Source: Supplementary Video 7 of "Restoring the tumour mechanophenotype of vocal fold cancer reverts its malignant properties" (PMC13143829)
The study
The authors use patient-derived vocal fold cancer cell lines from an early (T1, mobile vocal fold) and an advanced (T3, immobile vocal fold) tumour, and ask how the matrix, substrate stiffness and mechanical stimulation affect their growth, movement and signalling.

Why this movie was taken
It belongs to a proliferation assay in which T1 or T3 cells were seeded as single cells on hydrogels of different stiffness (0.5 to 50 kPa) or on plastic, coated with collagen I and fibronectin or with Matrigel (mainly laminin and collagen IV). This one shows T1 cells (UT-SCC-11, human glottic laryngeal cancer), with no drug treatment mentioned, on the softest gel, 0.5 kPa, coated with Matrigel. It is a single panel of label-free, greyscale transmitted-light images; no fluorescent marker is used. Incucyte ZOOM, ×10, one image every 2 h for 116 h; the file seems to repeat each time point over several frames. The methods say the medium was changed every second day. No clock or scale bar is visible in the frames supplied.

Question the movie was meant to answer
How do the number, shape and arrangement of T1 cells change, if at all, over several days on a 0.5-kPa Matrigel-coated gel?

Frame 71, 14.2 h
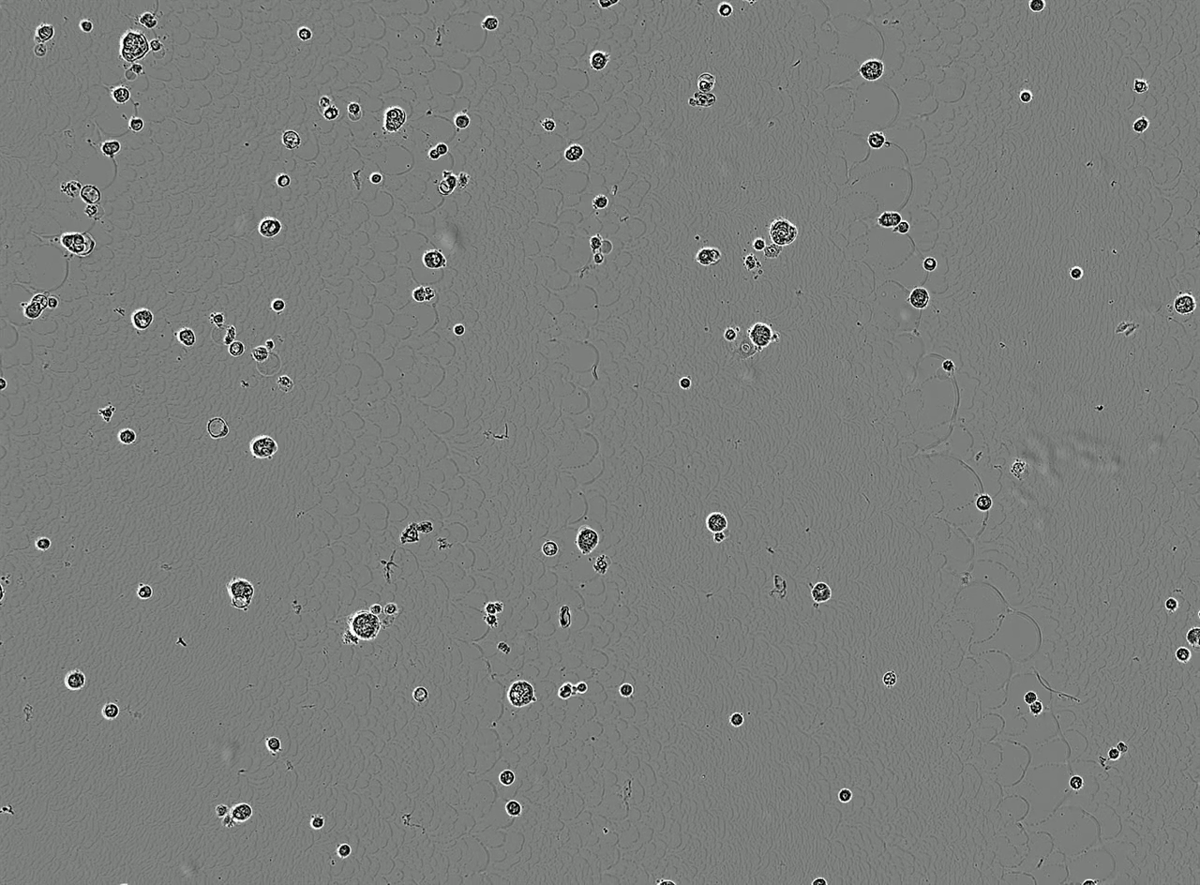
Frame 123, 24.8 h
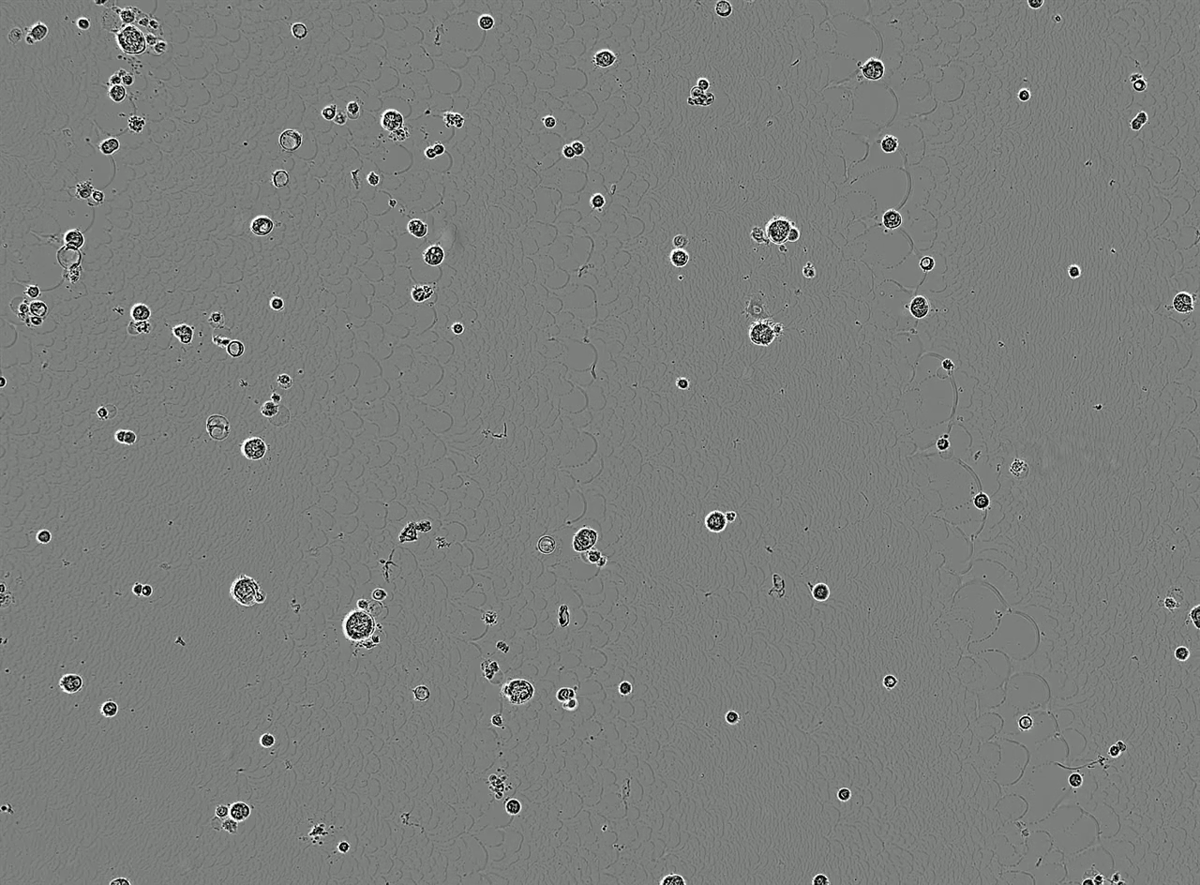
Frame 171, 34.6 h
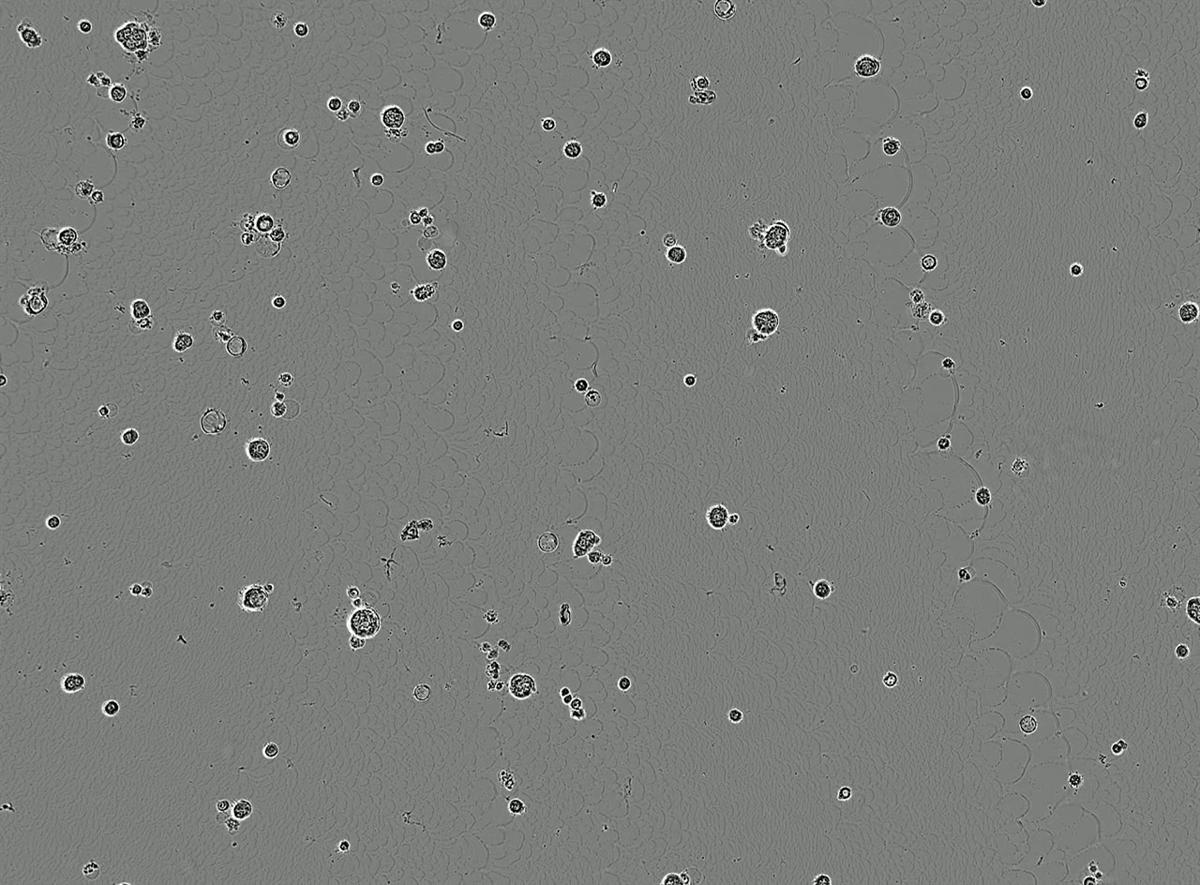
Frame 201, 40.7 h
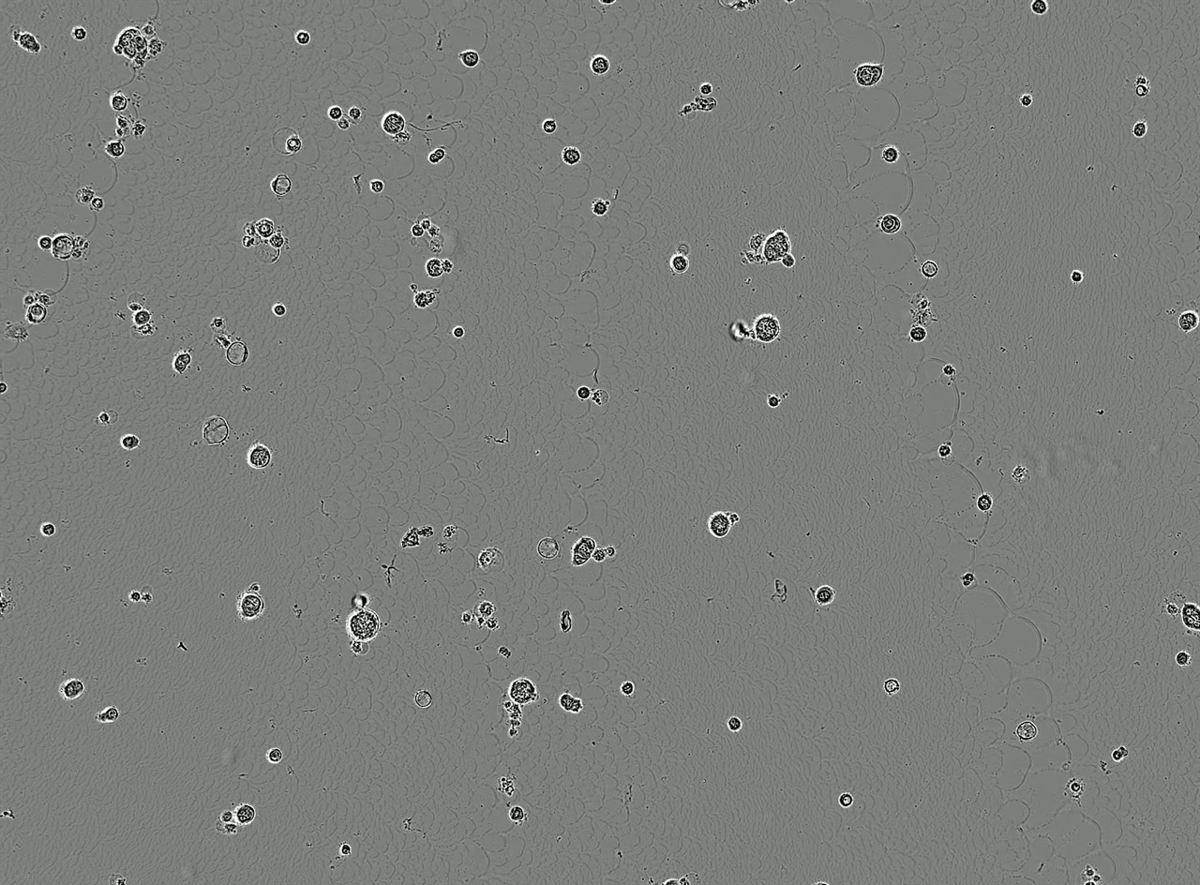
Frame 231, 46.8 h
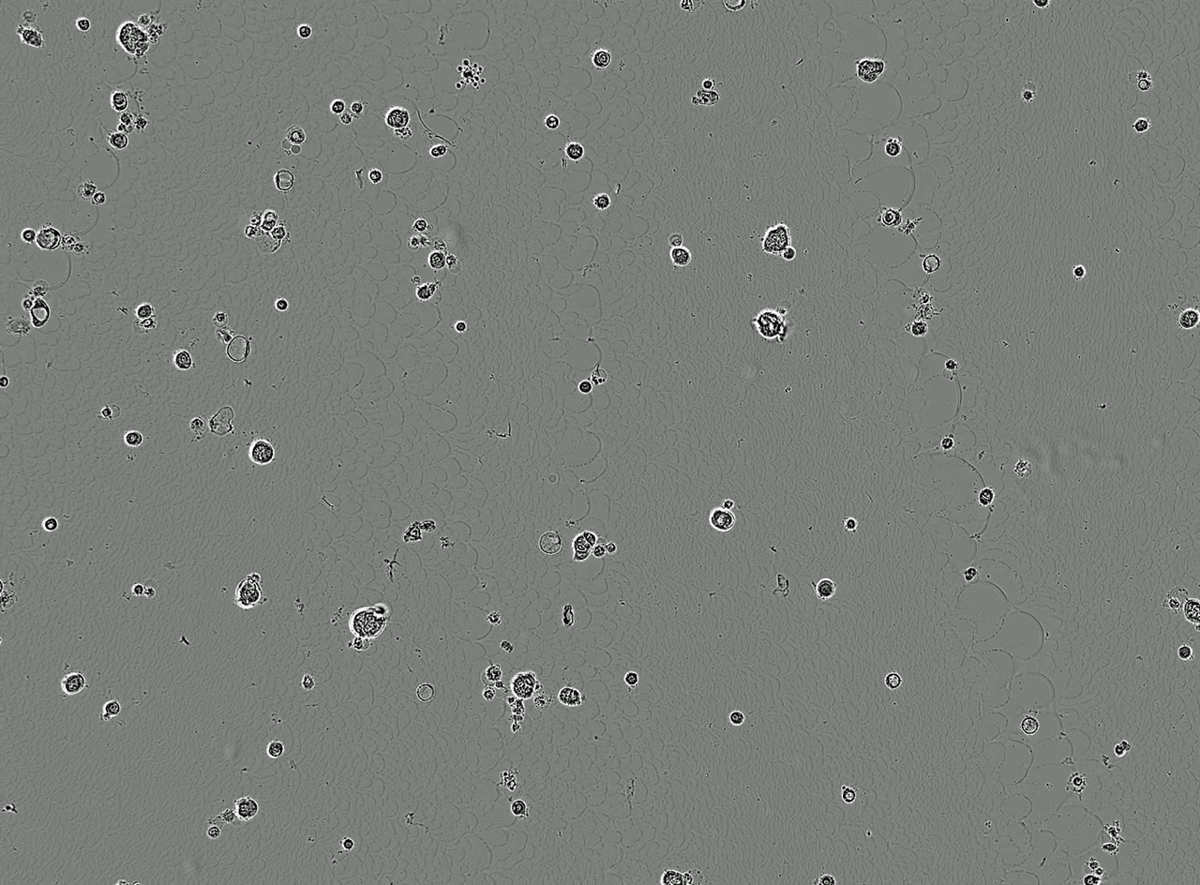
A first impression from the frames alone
Satellite moves about half a turn around a spheroid in mostly one direction over 40 h, suggesting slow spheroid rotation. Seen: the satellite sits below the sphere at 9.8-16.5 h, to its lower right at 19.7-23.2 h, right or upper right at 24.8-40.7 h, above at 42.9-46.8 h and upper left at 48.8-49.7 h, before breaking up around the rim at 50.9 h. The net path is roughly 200 degrees anticlockwise, with only small reversals, while the sphere stays in place. The notes treat attached bodies as swinging passively, but this one does not simply wag. In the lower central aggregate, the flat cell moves the other way between about 13 and 26.5 h (lower left, above, right), which a single shared flow does not easily explain. Known: some epithelial cells and acini rotate coherently on or in basement membrane matrix. Inference: the sphere may turn slowly by actomyosin-driven motion of its cells against laminin. The satellite could instead crawl or be nudged in steps, and sampling every 2 h could hide faster turns.

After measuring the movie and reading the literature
Dead-looking cell shifts around a cancer-cell ball
A small dead-looking cell stuck to one ball of early vocal fold cancer cells ends up about 211 degrees further round its rim after 40 hours, but it gets there in four jumps, and the images cannot show whether the ball turned with it.

Whether the ball turns cannot be settled here: that needs marked cells imaged every few minutes, and the substitute test on this label-free 2-h movie is mixed.

T1 vocal fold cancer cells on the softest Matrigel-coated gel round up into small balls, many with dead-looking cells on the rim. The first reader followed one such satellite and proposed that the ball slowly rotates.

The motion is real. After registering the gel background, one ragged body stays 16-19 px from the ball centre and passes from 265 deg at 8 h, through 19 deg at 24 h, to 116 deg at 48 h, before fragmenting at 50 h. The net change is +211 deg anticlockwise. Of five aggregates with a usable satellite, only this one exceeds half a turn.

"Mostly one direction" is weaker than it looks. Four steps supply 206 of the 211 degrees; the other fifteen nearly cancel. Just before the window, a similar body jumps -143 deg. With that step included the net is +68 deg, and random signs do as well 77% of the time; for the chosen window alone p is 0.07.

Does the ball turn? Over eight large steps, internal texture fits no rotation (0.62) and rotation with the satellite (0.61) equally. But at the four jumps that make up the turn, rotation with the satellite fits better in 4 of 4, or 3 of 4 in the outer ring, by small margins. At 46-48 h the best fit is +48 against +51 deg. Conversely, the best fit at 20-22 h is in the opposite sense, and a round inclusion seems to stay at the lower right from 44 to 50 h. Partial turns in jumps remain possible; slow steady rotation is not shown.

A common flow is a poor explanation: displacement across the field is not raised at the measured jumps, and other satellites wag, stay fixed or move in either sense.

In the T3 movie, one of ten bodies viewed has debris that circles a tethered cell clockwise by roughly 1.9 turns in 48 h, while the tether stays put. Several points are unresolved, and the vacuole shifts about 50 deg with it at first. It suggests, without proving, that debris can move independently of the cell. The 50-kPa movie has spread cells and cannot test this.

The best reading is a loose remnant shifted in jumps. The cause, and any role of laminin, integrins or myosin, is untested. In the passages and figures checked, the source paper uses this movie only for slow growth on 0.5 kPa. Organoid rotation shown with tracked nuclei is already known (PMC7903752).

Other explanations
1. The ball turns, carrying the satellite: about 20%, as occasional partial turns rather than slow steady rotation. For: the 4-of-4 texture result just given. Against: the margins are small (0.05-0.13); the free best fit is -40 deg at 20-22 h (satellite +46), and 112 (full disc) or -40 (outer ring) at 38-42 h (+65); the inclusion seems fixed at 44-50 h. From 54 to 90 h texture stays within 20 deg in 17 of 18 intervals, but the satellite is gone by then. The test recovers synthetic rotations exactly but has low power on real pairs.
2. Common flow or a handling event: about 8%. Against: the fraction of bodies displaced by more than 5 px is 13%, 18% and 14% for 20-22, 22-24 and 46-48 h, inside the 12-26% range for 4-48 h (50-52 h and later are lower). Satellites do not share phase or sense. Local convection is not excluded.
3. Active crawling by a living satellite: about 5%. Against: ragged and fragmenting, never spread.
4. Different bodies mistaken for one, or turns hidden between images: cannot be excluded at 2-h sampling; about 2% for the whole track, more for the 6-8 h step.

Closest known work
PMC7903752 (opened at its rotation passages), the nearest: nuclear tracking shows uniform rotation of the epithelial monolayer in pancreas-derived organoids, some rotating and others not. Same: 3D epithelial bodies that can rotate. Differs: embedded organoids with tracked nuclei, so rotation is demonstrated; here only one attached body is seen to move. 
PMC6514079 (abstract only): rotation of chicken intestinal organoids in Matrigel. 
PMC10903482 (abstract only): persistent rotation in mammary organoid alveoli. 
PMC9943890 (abstract only): rotation of flat T84 colonies. 
From memory, not retrieved by title search: mammary acinus rotation linked to laminin assembly. 
Left as possibly new: displacement of a dead-looking remnant round the rim of a cell ball on a soft gel. No search was aimed at that, so its absence from the results is weak evidence.

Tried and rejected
Ellipse orientation of the ball as a rotation marker: axis ratio 1.01-1.19, too round to use. Internal-texture angular correlation: exact on synthetic rotations, low power and mixed on real 2-h pairs. Automatic rim-angle tracking of nine aggregates: contaminated by debris and neighbours in B, D, G and I. Whole-field handling as cause of the jumps: not supported. Post-90 h frames not used: at 92 h the ball is displaced by about 25 px and the registration shifts. One texture run returned no output and was replaced by a check. My earlier draft called rotation 'not supported'; the 4-of-4 texture comparison at the jumps made me change this to 'cannot tell'.

